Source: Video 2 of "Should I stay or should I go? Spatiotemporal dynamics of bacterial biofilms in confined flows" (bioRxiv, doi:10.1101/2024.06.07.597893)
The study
The authors grow biofilms of the bacterium Pseudomonas aeruginosa PAO1 GFP in straight microchannels (PDMS on glass, 100 × 100 µm cross-section) fed with culture medium at constant flow rate, and combine imaging, pressure recordings and modelling to study how flow and biofilm development affect each other.

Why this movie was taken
It belongs to a separate set of higher-resolution recordings of the initial phase, made at three flow rates (0.2, 2 and 20 µL/min); this one is labelled Q = 2 µL/min. Cells were left in the channel for 3 h without flow so they could adhere, then brain heart infusion medium with ampicillin was flowed at about 26 °C. Single panel, differential interference contrast (DIC, 40× objective), greyscale; no fluorescence is shown. The view is of cells on the glass surface. One frame every 2 min; the printed clock runs from 00:00 to 03:32 (hours:minutes). Scale bar 10 µm. The flow direction is not marked in the frames.

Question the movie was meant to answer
What do the bacteria on the surface do during the first hours of flow at this rate, and does their number change?

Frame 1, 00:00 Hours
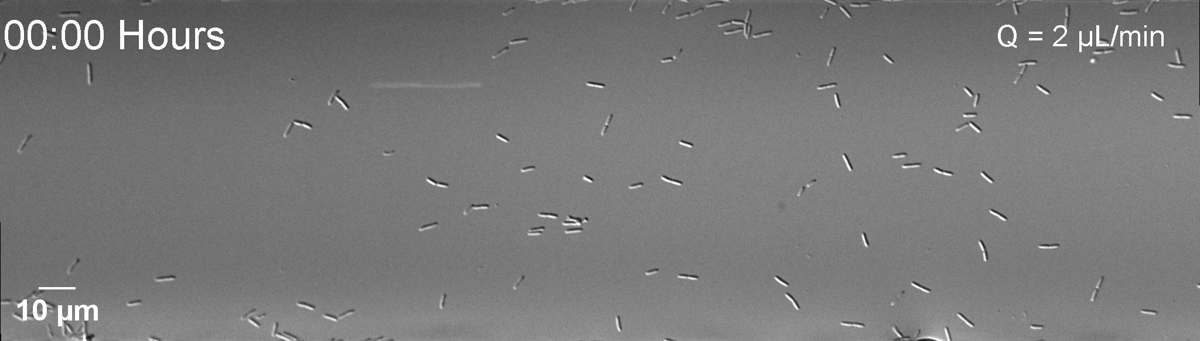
The bacteria here are *P. aeruginosa* founder cells at the start of biofilm formation, still a sparse population of roughly a hundred rods on the glass floor of the channel. In other work, this species is known to attach first by its flagellum or a cell pole, then lie flat, while retractile type IV pili let it twitch across the surface and adhesins and secreted matrix strengthen its hold. Growth and division add cells; detachment, or swimming away, removes them. The incoming medium feeds the cells while pulling on them: this flow rate implies a mean speed near 3 mm/s and a wall shear of a few tenths of a pascal. The experiment asks which side of that balance wins.

At time zero most rods lie flat, singly or in small loose groups with bare glass between them, and point in many directions, so flow has not aligned them. Several are constricted at mid-cell or paired end to end, suggesting that some are already dividing. No microcolonies have formed, so any that appear later can be followed from these founders. A faint streak about 30 µm long along the channel is probably a cell carried past during the exposure, which would mean flow is already on.

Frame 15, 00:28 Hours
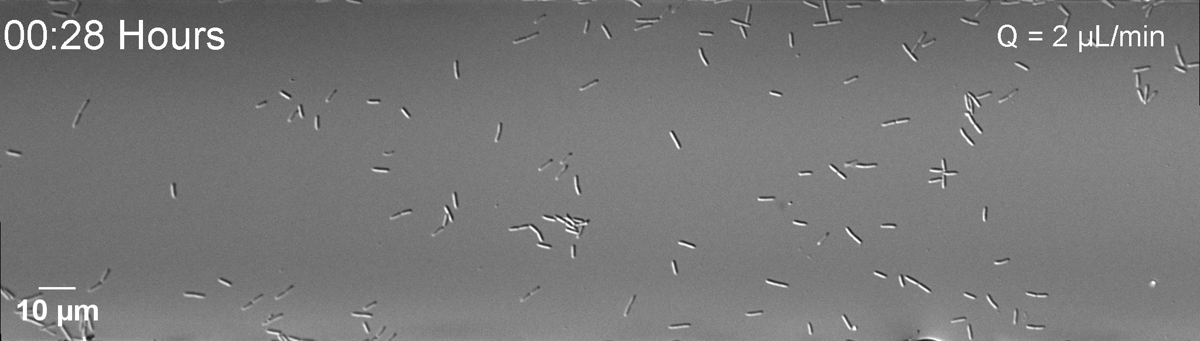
The attached cells are growing, dividing and crawling, and so far flow is not clearing them. One isolated rod lengthens by nearly half in 28 minutes and pinches at mid-cell, implying a doubling time near 50 minutes. Another, already constricted near the start, leaves the view, and a half-length rod, probably its daughter, comes back. Constriction and short rods argue against ampicillin-induced filamentation.

The elongating rod travels about 10 µm, mostly across the channel, which fits active twitching by type IV pili; pili are not visible here. Yet the population leans one way: nearly all steps longer than 2 µm head toward the sparser end, so drag may bias the crawl. Cells also change posture. Near the crowded end one stands end-on or tilted from 00:00 to 00:24, creeps about 7 µm the opposite way and lies flat by 00:26; whenever tilted, its blurred free end trails toward the sparser end.

Numbers rise by roughly a quarter. The group below mid-channel grows from a few rods to a crowded cluster, and elsewhere several rods meet in a star. Most cells remain scattered, so daughters seem to disperse as well as stay.

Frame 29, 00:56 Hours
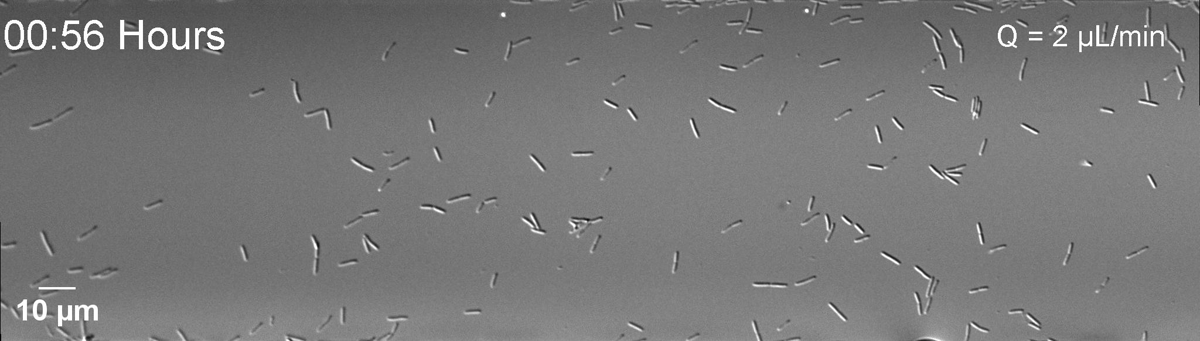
The population is still spreading as it grows, with daughters separating and temporary groups coming apart. The cluster below mid-channel sheds its outer rods within about four minutes but keeps a tight knot of about five on the same spot through 00:56. It is therefore best read as passing crawlers gathered around a firmly held core. The star turns over too, shedding and regaining rods until it becomes a fan.

Daughters differ in how soon they part. One end-to-end pair split within four minutes and lay roughly 11 µm apart six minutes later, consistent with twitching. Another, visibly constricted by 00:38, bent at the septum but still touches end to end at 00:56. An isolated rod near one end of the view grew about 1.5-fold into a joined pair, so growth remains fast.

Numbers again rise by about a quarter, less than the near one-half this growth would predict. Some cells are probably leaving by detachment or crawling out of view. Faint rods mostly share one orientation, so DIC shading, not lift-off, likely explains them.

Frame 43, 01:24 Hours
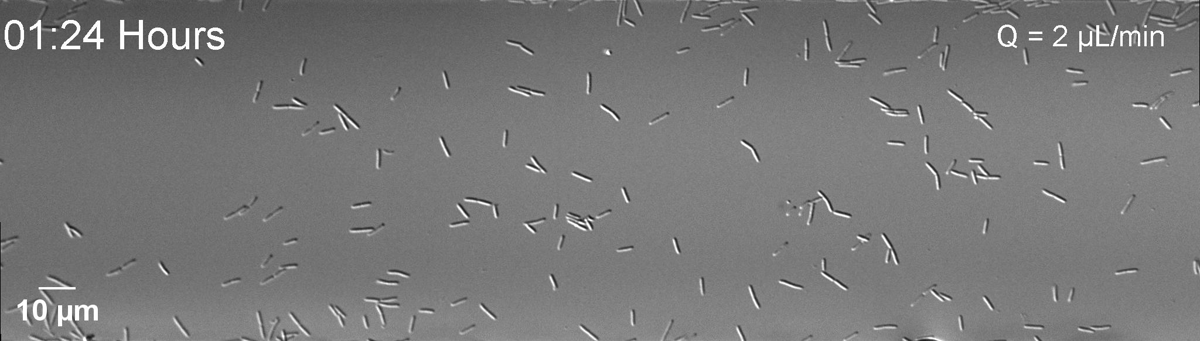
The surface population keeps dividing, yet it exports cells as well as adding them. One end of the view, sparse from the start, fills until about 01:04 and has thinned again by 01:24, with its upper part bare. The joined pair noted there bends into a right angle by 01:00. Each daughter lengthens about 20% in 14 minutes, again a doubling time near 50 minutes, and one looks pinched before they part. Separation can therefore lag most of a generation. The pair shifts as a unit to the edge and is gone by 01:24. Nearby, another rod divides and its daughters separate within about four minutes. Because these cells leave in steps, they are probably crawling rather than being torn off. Longer steps across the view still lean toward that end, nearly two-thirds of them.

The mid-channel knot fills around 01:10, then thins to several rods without leaving its spot, so its core is anchored although it does not expand. Rods crowd more along one side wall, perhaps because corner shear is weaker. Overall numbers rise by about a fifth, less than growth alone predicts, so losses likely offset much division. The pair's sharpening as it turned supports the DIC explanation for faint rods.

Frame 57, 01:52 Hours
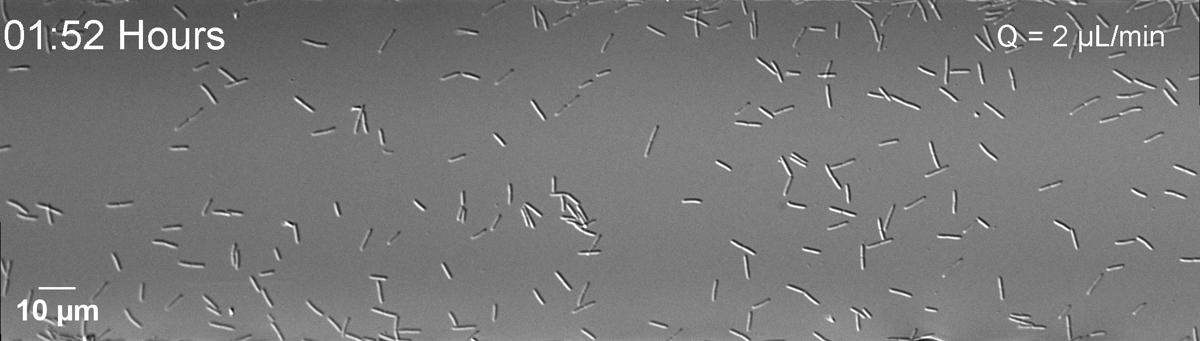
Growth is now outpacing loss in this view. The surface carries roughly a third more rods than at 01:24, whereas a 50-minute doubling time would predict nearly one-half more. One rod right of mid-channel lengthens about 1.5-fold over the interval, so growth has not slowed, and some export probably continues.

Exchange runs both ways. The lower part of the thinned end gains a loose row of rods by 01:34, loses several by 01:42, then refills. Cells are probably twitching in, although settling from the flow cannot be excluded.

Some cells now stay put. Two rods meeting in a T hold position from about 01:38 to 01:52 while both lengthen slightly, suggesting firmer adhesion or a pause in twitching. The mid-channel knot tightens by 01:38 and remains at 01:52, although its outer members rearrange. It has now kept the same spot since the start, so something there retains cells, perhaps local matrix or one firmly stuck cell, but it is still mainly a single-layer cluster rather than an established microcolony.

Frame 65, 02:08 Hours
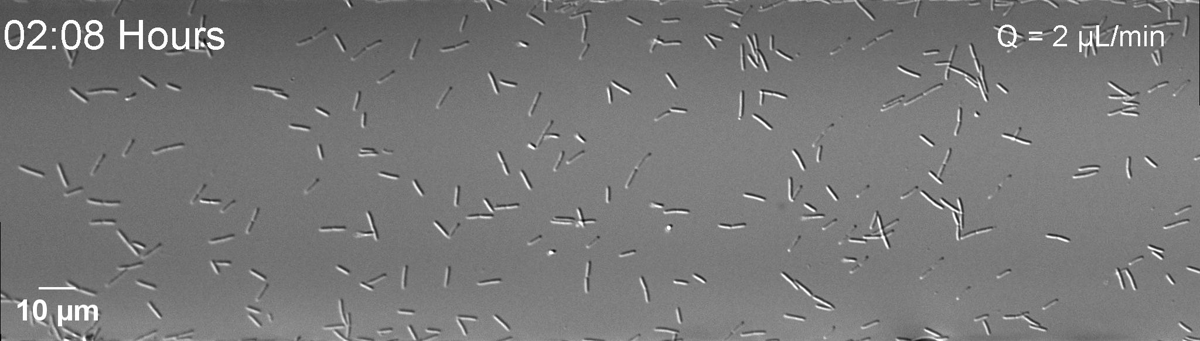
The surface population is redistributing faster than it is building clusters, and cells have recolonised the upper part of the sparse end. Here a rod advances about 12 µm along the channel in 8 minutes while a shorter rod apparently approaches from the opposite side; the two lie side by side at 02:02, then part. Opposed travel along the flow axis shows that drag alone does not set direction and fits pilus-driven twitching.

Another cell appears end-on at 02:06 and is tilted at the same spot by 02:08. It could be a cell just landed by one pole or an attached cell that stood up, so recruitment from the flow stays open.

A bent, joined pair lengthens about 25% in 16 minutes, again near a 50-minute doubling. Total numbers rise by only about a tenth, so some losses probably continue.

The mid-channel knot thins to a fan, then a small cross, but the cross sits on the knot's old spot, so a few cells stay held there while others leave. Stars and stacks form elsewhere too, mostly as a monolayer.

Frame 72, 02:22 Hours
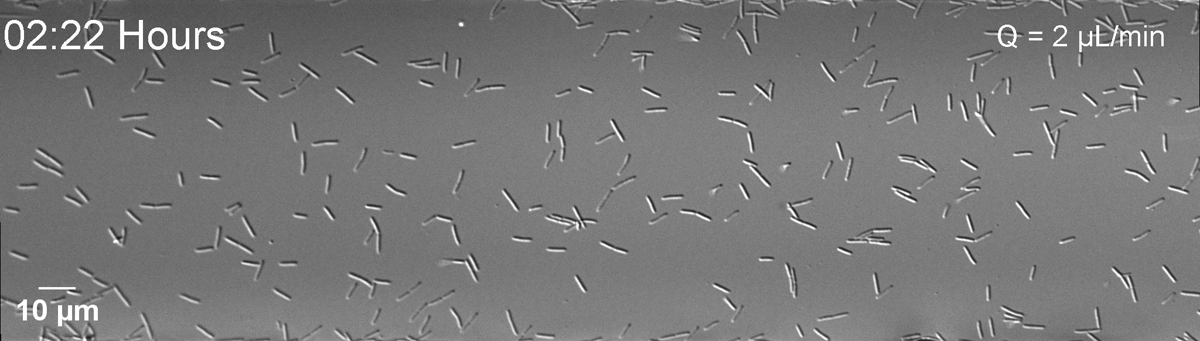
The attached cells are changing posture as well as dividing and crawling, and this adds to their mobility. Toward one end of the view, the cell that stood on end at 02:06 is tilted at 02:08, partly lowered at 02:10 and upright again by 02:12, apparently shifting several micrometres meanwhile. Nearby, what is probably one cell lies flat at 02:18 and tips up by 02:20. In other work, *P. aeruginosa* attached by one pole switches between crawling and upright "walking" with type IV pili (PMC5515259), so my landing-or-standing question now leans toward attached cells standing up. Such cells may also be poised to detach, but no departure is resolved.

Division still feeds dispersal. An end-to-end pair in the same area has split by 02:10, and its probable daughters lie about 11 µm apart by 02:12.

Larger stars and zigzags have mostly broken up, yet the small mid-channel cross stays in place throughout, further supporting local retention. Numbers are at most modestly higher, so continued loss or emigration probably offsets part of the growth.

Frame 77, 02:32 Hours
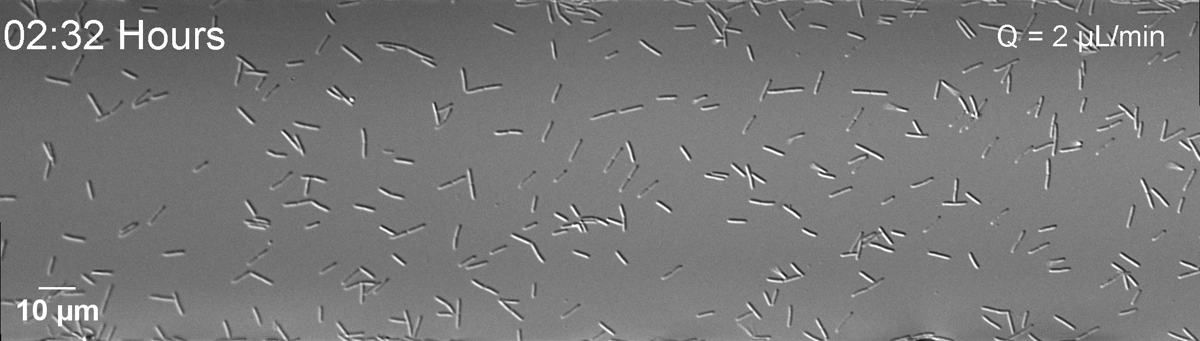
The surface cells keep swapping neighbours, and some now hold on by one end. At several sites a rod has one sharp pole and one blurred, fan-shaped pole, as if a pilus-anchored cell were swinging its free end or lifting it. Most fans point toward the sparser end of the view. If drag sets that direction, flow runs that way, but this is a guess, since flow direction is unmarked. Modelling predicts that twitching cells then tend to travel upstream (PMC6787227). Here the longer steps divide about evenly between the two directions, so there is no sign of a population-wide march away from the sparse end, although that end thins again by roughly a fifth.

Division continues: one rod about 8 µm long at 02:28 is apparently two half-length daughters, already apart, by 02:30. Another long rod, constricted at mid-cell, stays joined and nearly stationary.

The mid-channel cross persists and gathers a row of rods, strengthening the case for local retention, while a side-by-side raft elsewhere lasts until about 02:30, then splays. Total numbers rise only slightly, less than ten minutes of growth would give.

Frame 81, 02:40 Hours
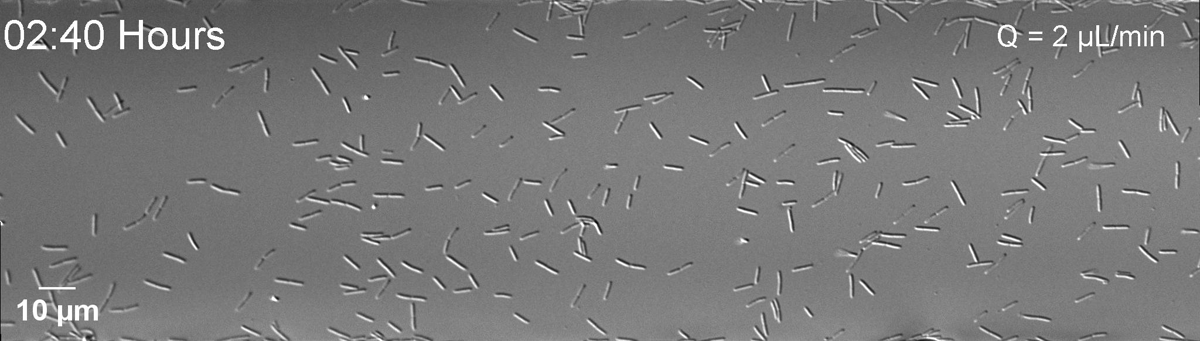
The surface cells keep growing while loosely attached neighbours come and go, and posture changes now look reversible. On the sparser side, one cell is tipped up at 02:34, and what is probably the same cell lies flat nearby from 02:36 to 02:40. Another stands nearly end-on at 02:38 and barely moves by 02:40. Standing therefore need not end in detachment or rapid walking, although some tipped cells may still be new arrivals.

Growth and separation remain uncoupled. A joined pair holds its place and lengthens roughly 10–15% in 8 minutes, as a 50-minute doubling predicts, while another constricted pair stays together without parting.

Groups differ in stability. A stack of three breaks up within two minutes, yet nearby a small side-by-side raft gains a rod and keeps its place to 02:40. The mid-channel cross also persists, though it loses part of its row. Several rods re-enter the sparse end, and total numbers appear at most slightly higher, so some export probably continues.

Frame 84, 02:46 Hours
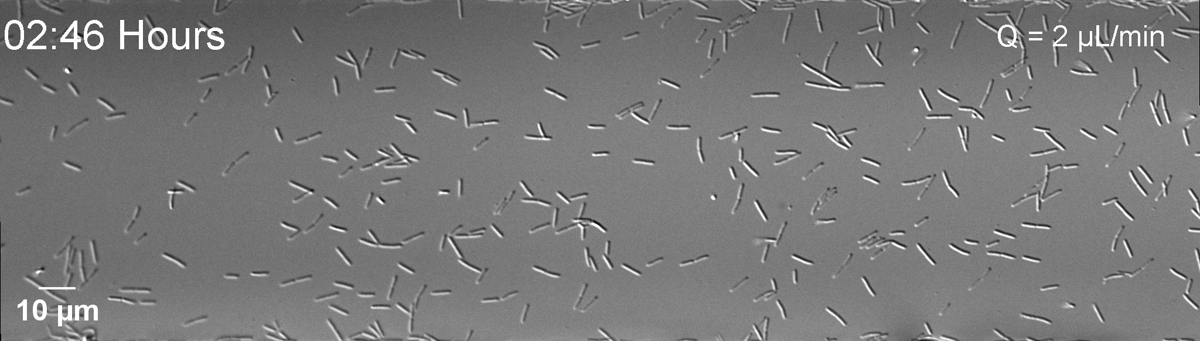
Division keeps supplying cells that disperse while the surrounding fluid carries others past. Toward the crowded end, a joined pair about 9 µm long at 02:42 has parted into two half-length daughters by 02:44, their centres only about 6 µm apart by 02:46. Nearby, two side-by-side rods travel about 8 µm in four minutes without losing contact, so neighbours can move together, probably by pilus-driven twitching plus loose pole or side contacts.

Several thin streaks along the channel at 02:42 and 02:44 are probably cells swept past near the glass. Detached and incoming cells are therefore both possible, though no landing or release is resolved. One cell appears end-on at 02:44 and what is probably the same cell lies flat there at 02:46: a landing, or an attached cell lying back down.

The mid-channel cross persists and links into a branching chain of rods, further supporting retention, and another loose group gathers at the sparse end. Total numbers barely change, as expected over six minutes.

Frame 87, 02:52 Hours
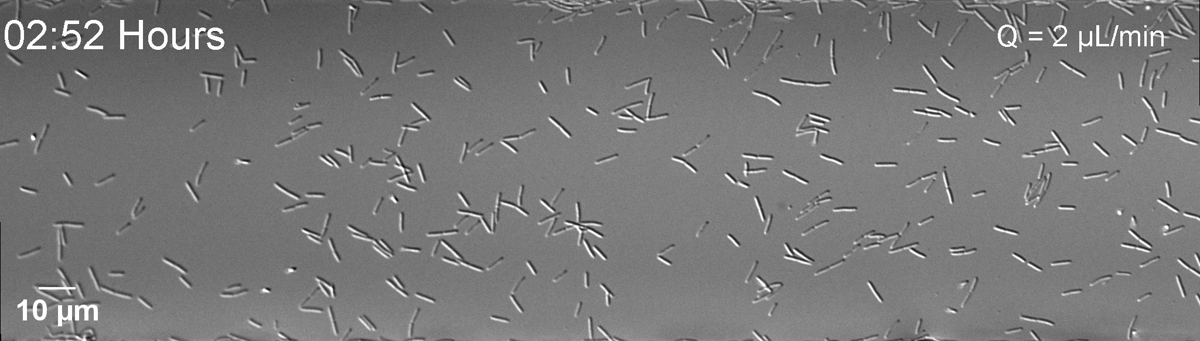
More surface cells are now holding on by one end, while neighbours keep trading contacts. Toward the crowded end, a patch with no clearly end-on rods at 02:46 holds several upright or tilted cells by 02:50–02:52. One swings its blurred free end toward the sparse end at 02:48, and what is probably the same cell is upright by 02:50. A tilted neighbour stays put from 02:50 to 02:52, so polar attachment can withstand this flow, though some may be new arrivals. Elsewhere an apparently upright cell shifts only 4–5 µm in six minutes, compatible with slow pilus-driven walking. The fans again mostly trail toward the sparse end, modestly supporting my flow-direction guess.

A branched chain at the crowded end tightens into a side-by-side bundle, and nearby an end-to-end pair now shows a gap, probably a completed division. The mid-channel cross persists, whereas the sparse-end group splays. Total numbers barely change, so growth and export cannot be separated over this interval.

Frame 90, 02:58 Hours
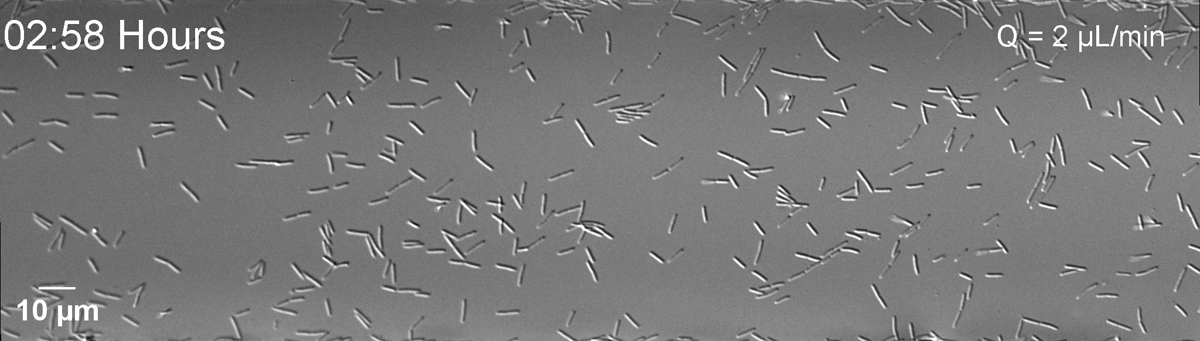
The surface cells are still dividing, crawling and regrouping. Right of mid-channel, a constricted pair at 02:52 has become two half-length rods with a gap by 02:54, and by 02:56 neither remains at that spot. A nearby rod travels about 11 µm toward the crowded end in six minutes, at roughly 2 µm/min, turning as it goes. Such persistent motion suggests twitching. One-ended fans again mostly trail toward the sparse end, so if drag orients them this cell is climbing against the flow, though the flow direction remains a guess.

Contacts can compact as well as break. A zigzag above mid-channel becomes a side-by-side raft of about five rods by 02:54–02:58, while another cluster rearranges at 02:54 and has dispersed by 02:56. Cell–cell contact, possibly helped by sticky surface polymers, may hold the raft briefly. The mid-channel cross persists, and several rods occupy the upper sparse end. Total numbers barely change, as six minutes of growth with some loss would allow.

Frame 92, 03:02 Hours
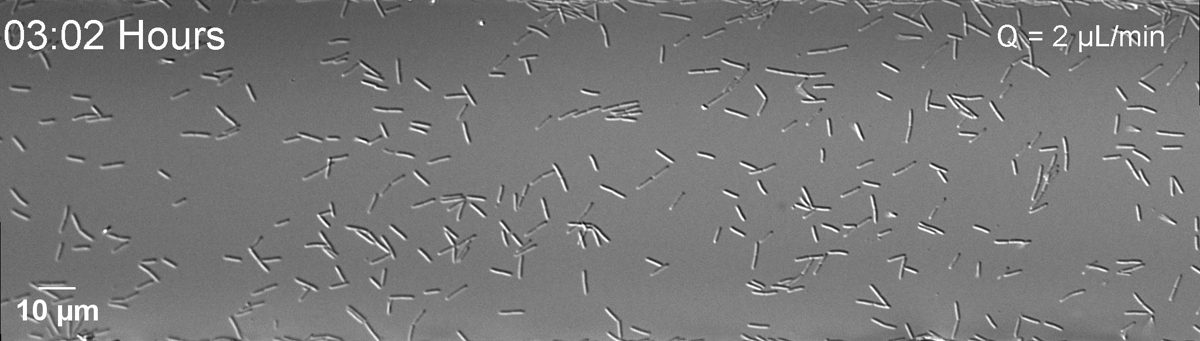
The surface cells can keep crawling while they divide. Right of mid-channel, one rod about 7 µm long travels roughly 7 µm in four minutes, mostly across the channel, and ends with a clear septum but its halves still joined. Pilus traction along different headings probably helps pull such daughters apart later. Nearby cells barely shift, so this is movement, not drift of the view.

A fan of rods also advances about 5 µm toward the crowded end while its members rearrange, so a loose group can move without fully dispersing. Close by, a cell appears end-on at 03:00, and what is probably the same cell is tilted at 03:02, its blurred end toward the sparse side. Whether it landed or stood up remains unclear.

The five-rod raft above mid-channel persists, now with a row of rods leading off it, and the mid-channel cross packs into a fan while losing its short chain. Total numbers barely change.

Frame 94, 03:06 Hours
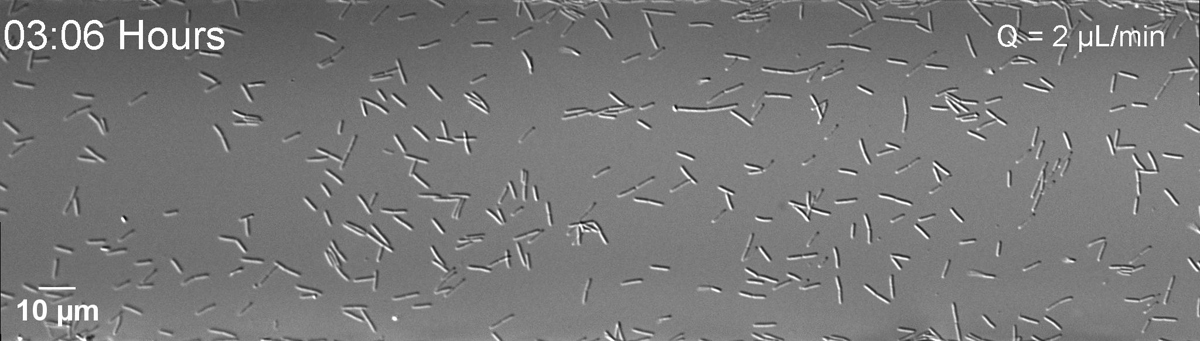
The surface cells are sliding along one another and moving as joined units, so contact lasts longer than fixed position. The compact raft above mid-channel shears into a staggered row by 03:06; whatever joins these cells still lets them slide, which argues against a firm matrix.

Right of it, an apparent end-to-end chain about 16 µm long turns until it lies along the channel and advances roughly 8 µm toward the sparse end, its bright, perhaps tilted, pole leading. Pili at that pole could pull the whole chain, but drag could contribute if flow runs that way, as I guessed. Travel is therefore not consistently toward the crowded end.

Left of mid-channel, a constricted pair bends and turns without parting, while a side-by-side pair and a zigzag chain apparently come apart by 03:04. Toward the sparse end, one upright cell barely shifts from 03:04 to 03:06, another sign of polar attachment. The mid-channel fan persists, and total numbers barely change.

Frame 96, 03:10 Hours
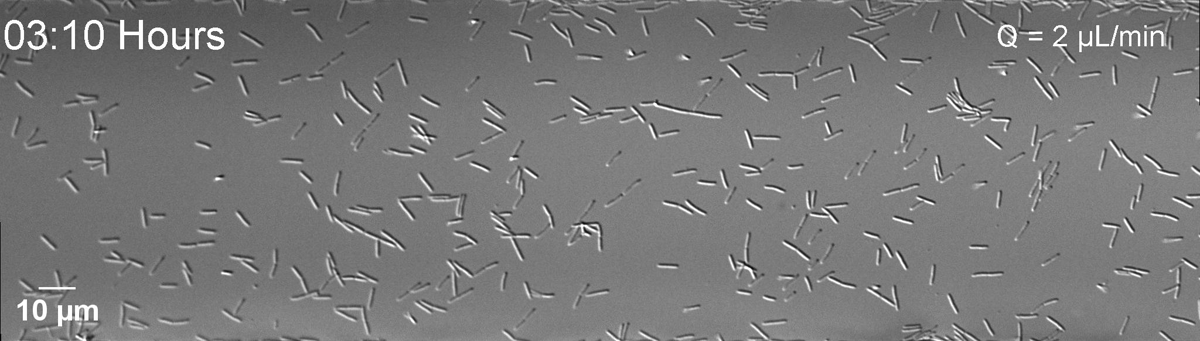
The surface cells are exchanging contacts within minutes, but some linked groups now grow by recruiting neighbours. Left of mid-channel, two side-by-side pairs join end to end by 03:08 into a chain of roughly 20 µm, with more rods at its sparse-side end. It holds to 03:10, and one rod stays attached as a T-shaped branch throughout. Just above it, a three-rod zigzag seen at 03:08 comes apart: two rods slide alongside each other, while the third forms a V with a rod apparently peeled from a neighbouring row.

The long chain right of mid-channel keeps the same pole leading and advances another 5–6 µm toward the sparse end, tilting slightly until its tip meets the staggered row. This persistence fits pulling by pili at that pole, though drag remains possible.

Rods briefly cross at several sites, probably cells climbing over neighbours, so contact does not strictly confine them to a monolayer. The mid-channel fan persists, and total numbers barely change.

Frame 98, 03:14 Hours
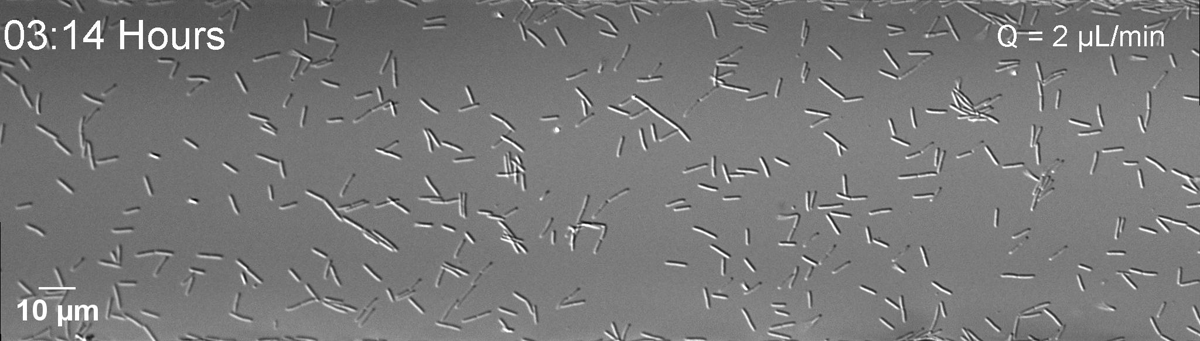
The surface cells are sorting into groups that grow and groups that dissolve, while division keeps supplying loose recruits. Left of mid-channel, the long end-to-end chain adds rods at its sparse-side end and now spans about 30 µm. Nearby, a small fan of rods packs into a criss-crossed cluster of about seven, probably by twitching neighbours joining, since this is too fast for division. Two rods lying side by side stay put throughout. By contrast, the staggered row right of mid-channel loses most of its rods.

The thick chain beside that row advances its leading pole about 3 µm every two minutes toward the sparse end, while turning roughly 25° away from the channel axis. Drag on a tethered chain should align it with flow, so this turn favours active pulling, probably by pili at that pole.

Below the paired rods, one long cell has become two half-length daughters, centres about 6 µm apart by 03:14. Total numbers barely change.

